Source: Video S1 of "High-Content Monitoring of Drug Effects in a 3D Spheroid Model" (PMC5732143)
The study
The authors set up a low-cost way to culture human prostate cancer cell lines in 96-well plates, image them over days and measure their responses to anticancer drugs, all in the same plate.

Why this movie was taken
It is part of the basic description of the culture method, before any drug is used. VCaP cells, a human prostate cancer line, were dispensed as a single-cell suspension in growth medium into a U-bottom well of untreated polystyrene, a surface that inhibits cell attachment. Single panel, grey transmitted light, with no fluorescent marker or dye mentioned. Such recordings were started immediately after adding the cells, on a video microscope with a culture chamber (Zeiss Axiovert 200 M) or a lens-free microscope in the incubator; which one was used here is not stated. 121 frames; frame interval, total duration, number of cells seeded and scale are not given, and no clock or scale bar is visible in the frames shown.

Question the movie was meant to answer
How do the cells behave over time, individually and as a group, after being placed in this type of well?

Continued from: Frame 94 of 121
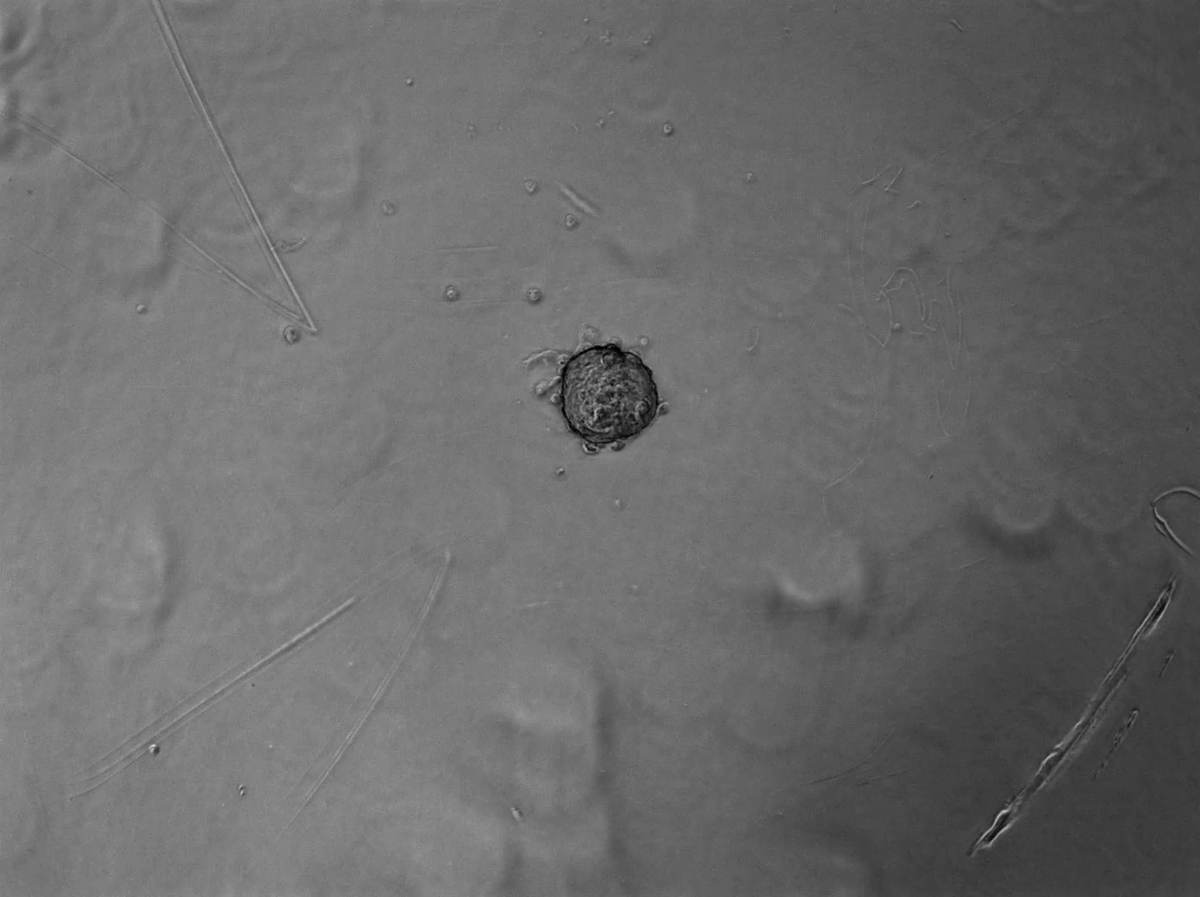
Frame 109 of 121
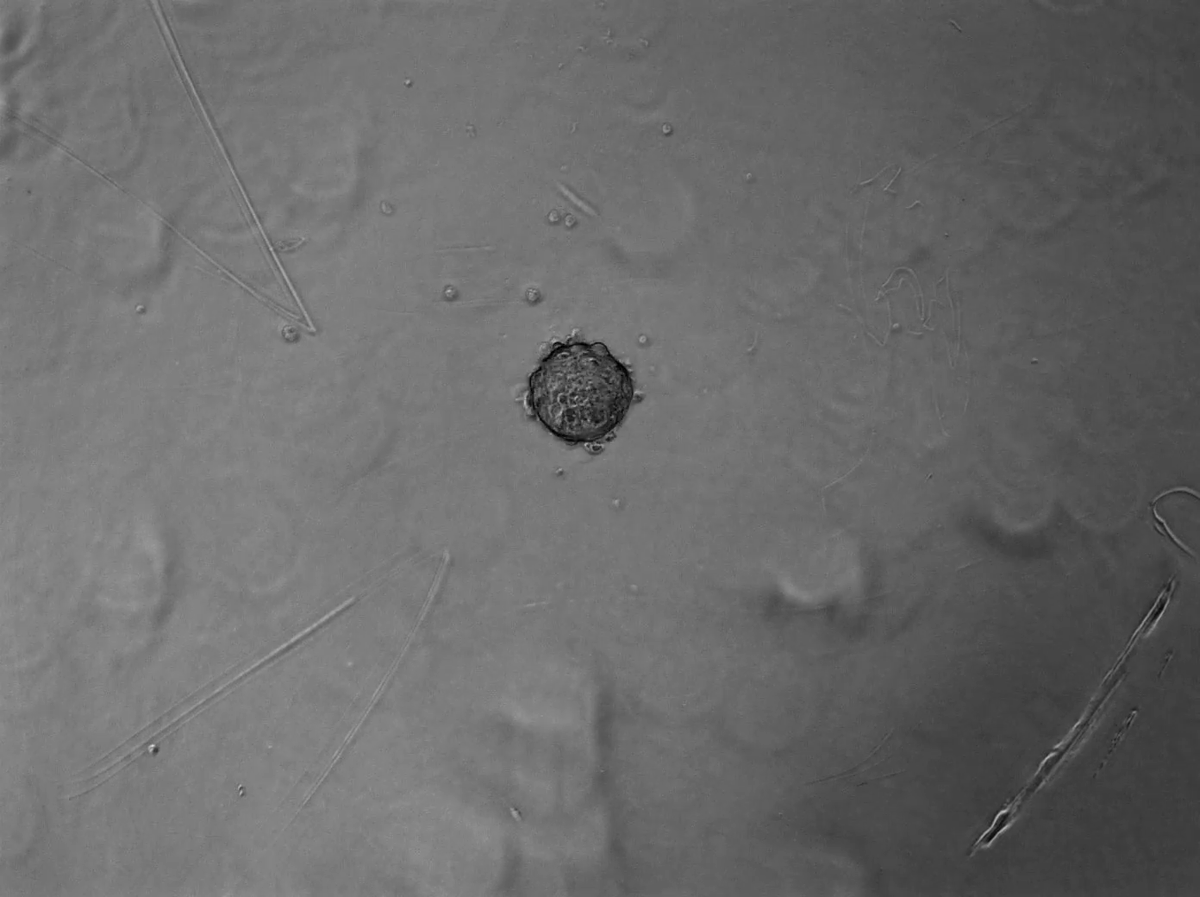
The VCaP spheroid holds together as one tissue while it wanders and its surface stays active. It rises slightly, becoming angular at its lower edge by frame 101, then rounds again and moves by about a third of its diameter, mostly between frames 104 and 107, back the way it came. This reversal argues against directed migration and fits a weakly gripped ball nudged by uneven traction, rolling or flow. The strand-like fringe disappears from view as the body returns over it, so those cells may be drawn in or merely hidden; loose cells still cling outside the rim.

The footprint keeps widening slowly, by about 5%. Growth, cell uptake or slight flattening could each explain that. Round cells now bulge from the upper rim, perhaps rounding for division, being incorporated or being extruded; no division is resolved.

Away from the spheroid, an outlier creeps about three cell widths from about frame 98 and comes to rest close beside another by frame 107. This slow, steady shift differs from the sudden jumps of earlier outliers, so crawling or slow sliding is possible; whether the two adhere is unclear.

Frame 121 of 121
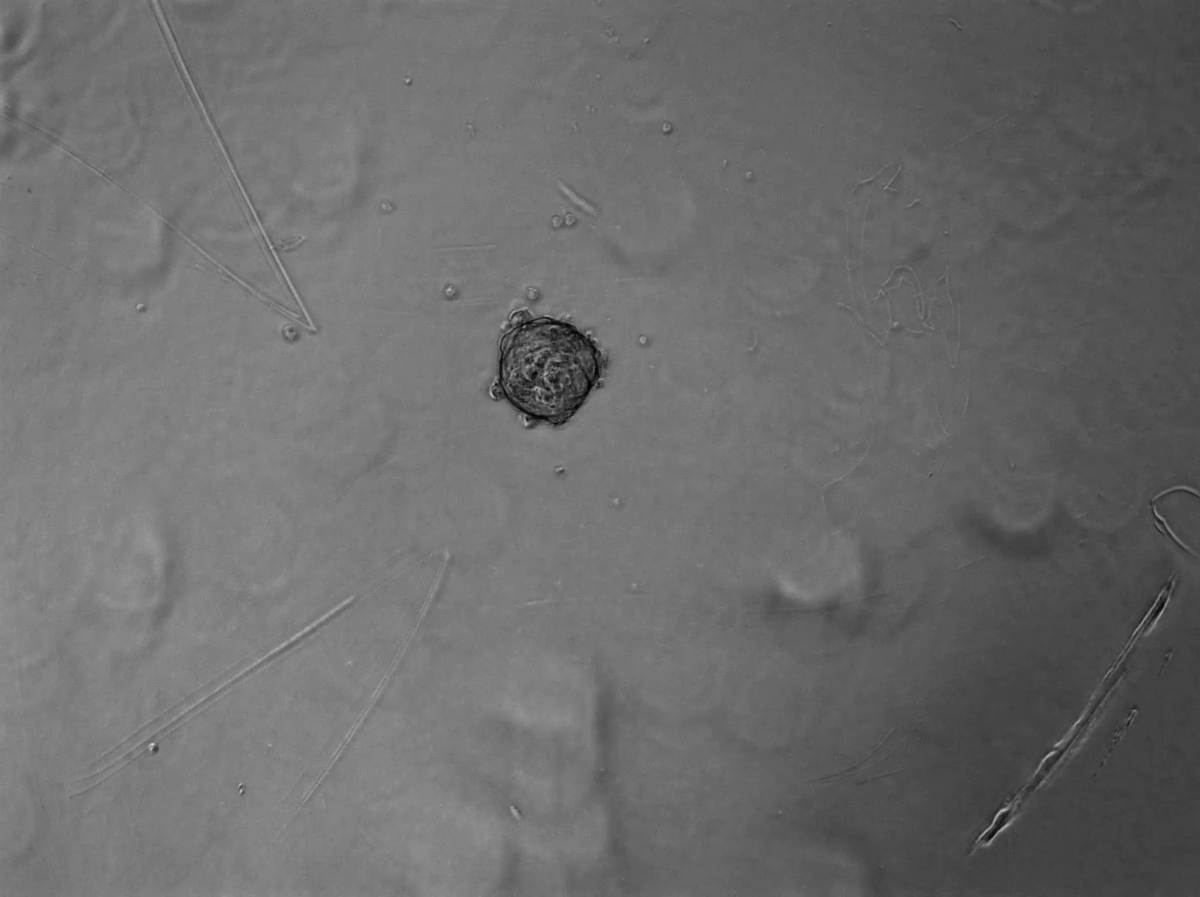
The VCaP spheroid ends the movie as one cohesive, compact tissue that still moves as a unit. It shifts sideways and downward by about two fifths of its width by frame 112, mostly in one step after frame 109, then works back upward through frame 121, while floor-bound bodies stay fixed. Between frames 114 and 119 it also spins in place: the round cells on its rim keep their order and travel clockwise together through about 100°, one from the side to the top. The rim cells are thus attached firmly enough to be carried round, and they circle the edge instead of crossing over the top, so this is turning on the floor more than rolling. Uneven traction or a swirl in the medium could drive it.

Its footprint is now nearly a fifth larger than when it first became round, a slow widening that fits modest growth, though flattening or cell uptake could contribute. The rim becomes angular at times but stays continuous, as expected if cadherin junctions and cortical actomyosin hold shape.

The spheroid appears to reach a small loose body by frames 110–113, then leaves it behind, so contact alone does not ensure capture; that body may be dead or weakly adhesive. The outlying pair persists. Overall, dispersed cells collected, adhered and compacted into one spheroid, with no division resolved.

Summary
VCaP cells that cannot grip the floor bind one another instead, and their own contractility probably then shapes the group into a tissue. Frame numbers stand in for time, since the interval is unknown. At frame 1 about two hundred round cells lay in a loose patch, probably gathered by gravity, and most outliers left the slope by frame 3. The footprint had fallen by about a third by frame 14 and by half by frame 22. Cells lining the gaps moved together in strands, suggesting that contacts bore load.

Lobes opened, swung and rejoined through frame 35, merged into an oval by frame 49, and were mostly drawn in by frame 64. The last arm, turned upward as the aggregate rotated, sank in by frame 72, leaving a nearly round, sharply bounded spheroid by frame 79. From then to frame 121 it wandered and turned as a unit while its footprint widened slowly, by nearly a fifth. Cadherin adhesion and cortical actomyosin are the likely drivers, inferred from other epithelial cells; neither was imaged. No division was resolved.

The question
As a group, VCaP cells collect at the bottom of the well, adhere, contract and remodel into one compact spheroid. The movie answers this clearly: frames 1, 22, 64 and 94 show scattered cells, open network, lobed oval and round body, and frame 121 shows that the spheroid persists.

The individual answer is partial. Early on, single cells stay round and seem to roll or drift rather than crawl; most join the aggregate, while a few remain outside to the end, one of them creeping slowly toward another after frame 97. Once outlines blur, after about frame 49, cells inside can no longer be followed, though some round cells on the rim can. Division, death and cell exchange inside the spheroid therefore remain unknown, as do real speeds, molecular causes and internal structure.

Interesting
1. The aggregate turns as one piece: it swings through frame 35, turns about 40° between frames 63 and 64, rocks until frame 73, and spins about 100° clockwise between frames 114 and 119, besides wandering with reversals. Weak, uneven traction could turn it, or flow or vibration could. The motion is certain, its cause is not. Tracking beads in the medium and inhibiting myosin would separate these.

2. Some cells stay out: round cells cling to the rim, and the spheroid leaves behind a small body it appeared to reach (frames 110–121). They may be dying, low in cadherin, or extruded. In colon cancer lines, round cells left at the spheroid border had lost E-cadherin, P-cadherin or α-catenin, depending on the line (PMC5773514). Exclusion is fairly sure, the reason here is a guess. Death dyes and E-cadherin staining, with tracking of labelled cells, would test it.

3. The side lobe rounds into a knob by frame 40, before the whole does, which resembles fusing drops with effective surface tension. After about frame 83 the footprint stops shrinking and slowly widens, which could mean that growth has begun, or that the body flattens or takes up rim cells. I am moderately sure of the first and of the widening, unsure of its cause. E-cadherin blocking, myosin inhibition and fusion assays would test tension; side-view imaging and EdU labelling would test growth.

